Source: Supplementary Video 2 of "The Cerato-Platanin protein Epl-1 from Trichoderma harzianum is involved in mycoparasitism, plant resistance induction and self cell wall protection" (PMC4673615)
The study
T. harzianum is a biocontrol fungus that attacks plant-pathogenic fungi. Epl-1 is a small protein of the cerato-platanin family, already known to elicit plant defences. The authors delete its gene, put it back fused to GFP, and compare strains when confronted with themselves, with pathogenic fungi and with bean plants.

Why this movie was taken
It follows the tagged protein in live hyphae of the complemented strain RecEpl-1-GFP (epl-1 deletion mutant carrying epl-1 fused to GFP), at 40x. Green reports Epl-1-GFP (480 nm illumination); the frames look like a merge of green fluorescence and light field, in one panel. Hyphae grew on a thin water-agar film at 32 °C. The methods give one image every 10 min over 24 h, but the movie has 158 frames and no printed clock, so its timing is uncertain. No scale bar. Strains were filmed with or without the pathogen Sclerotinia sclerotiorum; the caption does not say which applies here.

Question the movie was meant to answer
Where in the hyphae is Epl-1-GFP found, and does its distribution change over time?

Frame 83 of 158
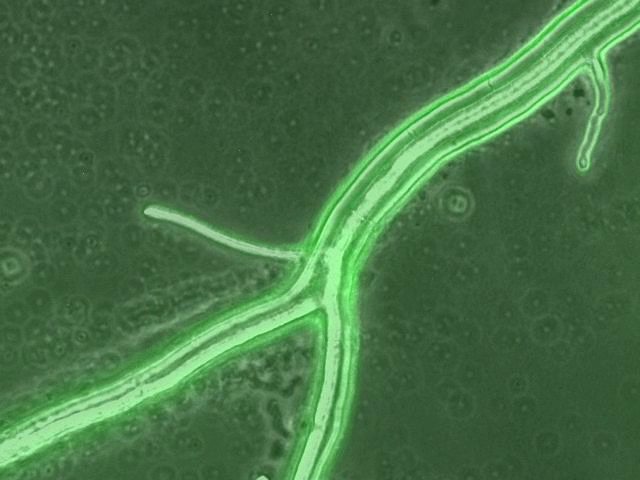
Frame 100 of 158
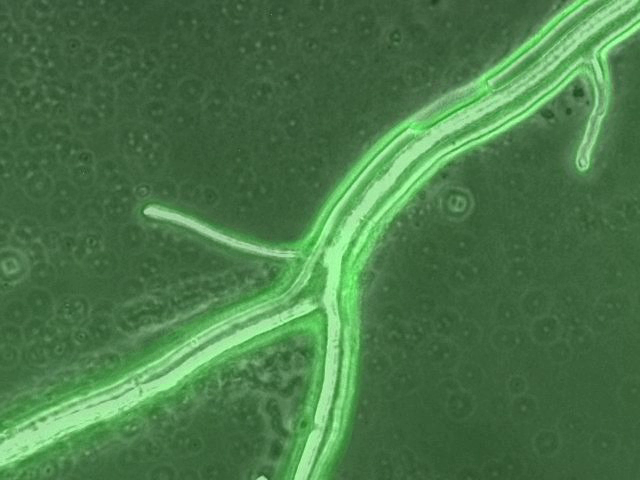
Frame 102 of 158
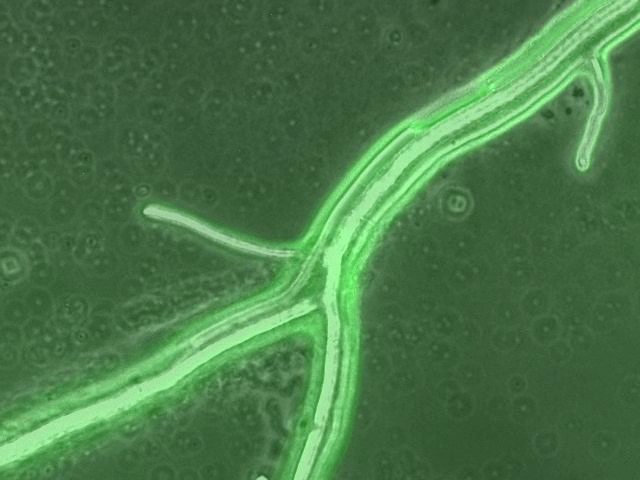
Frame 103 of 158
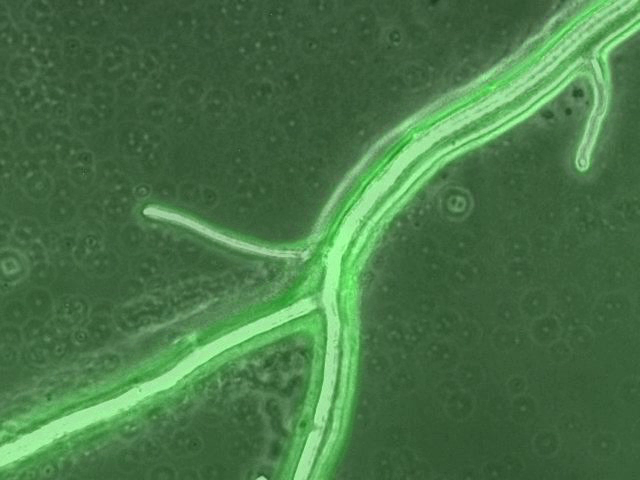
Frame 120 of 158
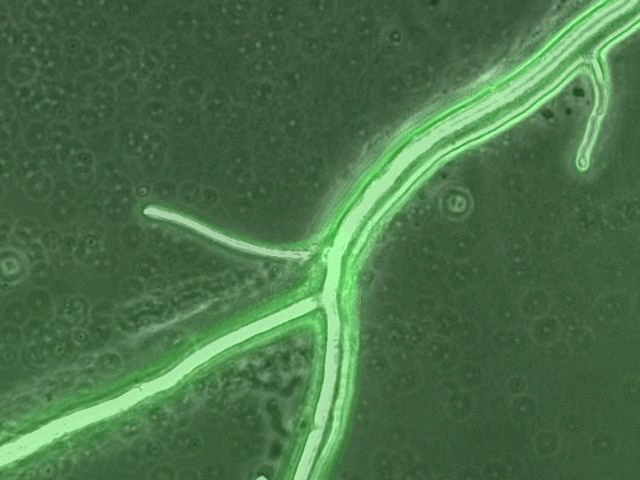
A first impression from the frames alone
Death appears to leapfrog: a distant stretch fails before the compartment between it and the first ghost. Seen: after the first ghost forms, the next compartment up and a separate lower-left stretch both change at frame 102. The compartment linking the ghost to that stretch keeps its outline until 103. Inference: if this is one continuous hypha, failure did not simply spread from neighbour to neighbour. A shared internal state, a pressure shock or a signal crossing a still-living compartment would fit. Continuity through the fork is likely but not proven.

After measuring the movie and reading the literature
One filament's compartments collapse out of neighbour order
In the one fungal filament that failed, six of six visible compartments collapsed within 13 movie frames, and one of them collapsed while the compartments on both sides still stood, so the failure did not simply pass along from neighbour to neighbour.

Three tests this claim needs cannot be run on these files: depth tracing through the fork, faster imaging, and a viability or turgor reporter. What follows is one hypha in one field.

Most of the movie is nearly still. Then one hypha in the bundle gives way. The failure is all-or-none per compartment: between two septa the refractile outline vanishes and, in that frame or the next, the green edge moves inward against the neighbouring hypha. The reader's order is right. The first ghost appears at 99; the next compartment up and a lower-left stretch change at 102; the compartment linking the ghost to that stretch goes at 103. None of seven segments on other hyphae and branches jumps at these frames.

Supplementary Video 1 is the same field at half the magnification, so it corroborates but does not replicate. It shows what lay beyond the left edge. Six of six compartments collapse, at frames 107, 102, 99, 103, 102 and 111 from upper right to lower left. The lower-left stretch therefore went with both neighbours standing: a second, separate start.

Continuity is very likely. An outline curves round the fork, and the linking compartment collapses as a unit between septa, one of which bounds the stretch that failed first.

Neighbour-to-neighbour spread now requires the linking compartment to have failed unseen. Its lower part does change slightly at 98, but hyphae that never collapse show similar changes. A signal leaping across it is not needed either: six compartments failing in random order most often give two starts (58%), and rarely one contiguous spread (4%). Septal plugging already makes subapical compartments separate units in Aspergillus, the nearest work I opened. What independence alone leaves unexplained is timing: all six in 13 of 158 frames, in this hypha only. A hypha-wide weakness or a shared cue would do.

The cause is untested. Drying is plausible at 60% humidity and 32 C, and drying hyphae shrink or flatten. But I first took the cycles in bundle width as a wetting sign, and they follow focus instead, so the images give no support for drying. Label is kept in the collapsed band, which argues against simple washing out. 'Death' is inferred.

The paper uses these movies for protein transport and wall localisation. The passages, Figs 2-4 and supplement parts I read do not mention collapse. The finding is a clear single case of a known principle, compartment independence; only the filmed order is left as new.

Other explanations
1. Shared internal state, signal or pressure shock crossing a standing M (about 20%). For: tight clustering in one hypha; U2 and L in the same frame. Against: random order gives the same pattern; no calcium, turgor or streaming reporter. Needs tests that cannot be run here.
2. Neighbour-to-neighbour spread hidden by slow sampling (about 10%). For: one-frame lag; small lower-M change at 98. Against: M stands at 102 in both magnifications; L2, the other neighbour, stands until 111; similar small changes occur in hyphae that never collapse.
3. Two hyphae touching at the fork (about 7%). For: no depth information. Against: outline runs round the fork; M collapses as one unit between its two septa at 103, and L abuts the lower of these.
4. Imaging artefact (about 3%). For: focus does drift. Against: changes are limited to compartments, permanent, in both magnifications, and absent from 7 of 7 control segments at those frames.
Enzymatic or programmed death, or attack by the pathogen, could underlie the main reading or rival 1; no viability marker, and the caption does not say whether pathogen was present.

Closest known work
Nearest: PMC5519613 (opened), Aspergillus niger: Woronin bodies plug about half of the most apical septa and all after the ninth compartment, making compartments separate cells. Same: compartment autonomy. Differs: laser cutting and growth, not spontaneous collapse. Left as new: the filmed order, with two starts, in one Trichoderma hypha.
PMC6078979 (opened): A. fumigatus under azoles, death scored by compartment, septa aid survival. Differs: drug, membrane rupture, fading GFP; passages read give no order along a hypha.
PMC12536064 (opened): drying lichen hyphae flatten gradually; cavitation not supported. Differs: bulk tissue; gradual.
PMC8236038 (opened): Penicillium hyphae shrink within an hour of lowered humidity; passages read show no compartment-wise snap.
PMC10023807, PMC6972715: search listings only, stress closes septal pores; hyphae differ in heat resistance.

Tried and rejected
Splice or global brightness: global steps fall at 28, 49, 112. Off-screen failure reaching L from the left: L2 stands until 111. Video 1 as replicate: same field. Finer timing from the two magnifications: no difference. GFP loss as a sign of lysis: not seen. Width cycles as evidence of drying: withdrawn, they track focus. Lower-M precursor as a hidden first failure: weak, similar changes in non-collapsing hyphae. Statistical case for a signal: none.

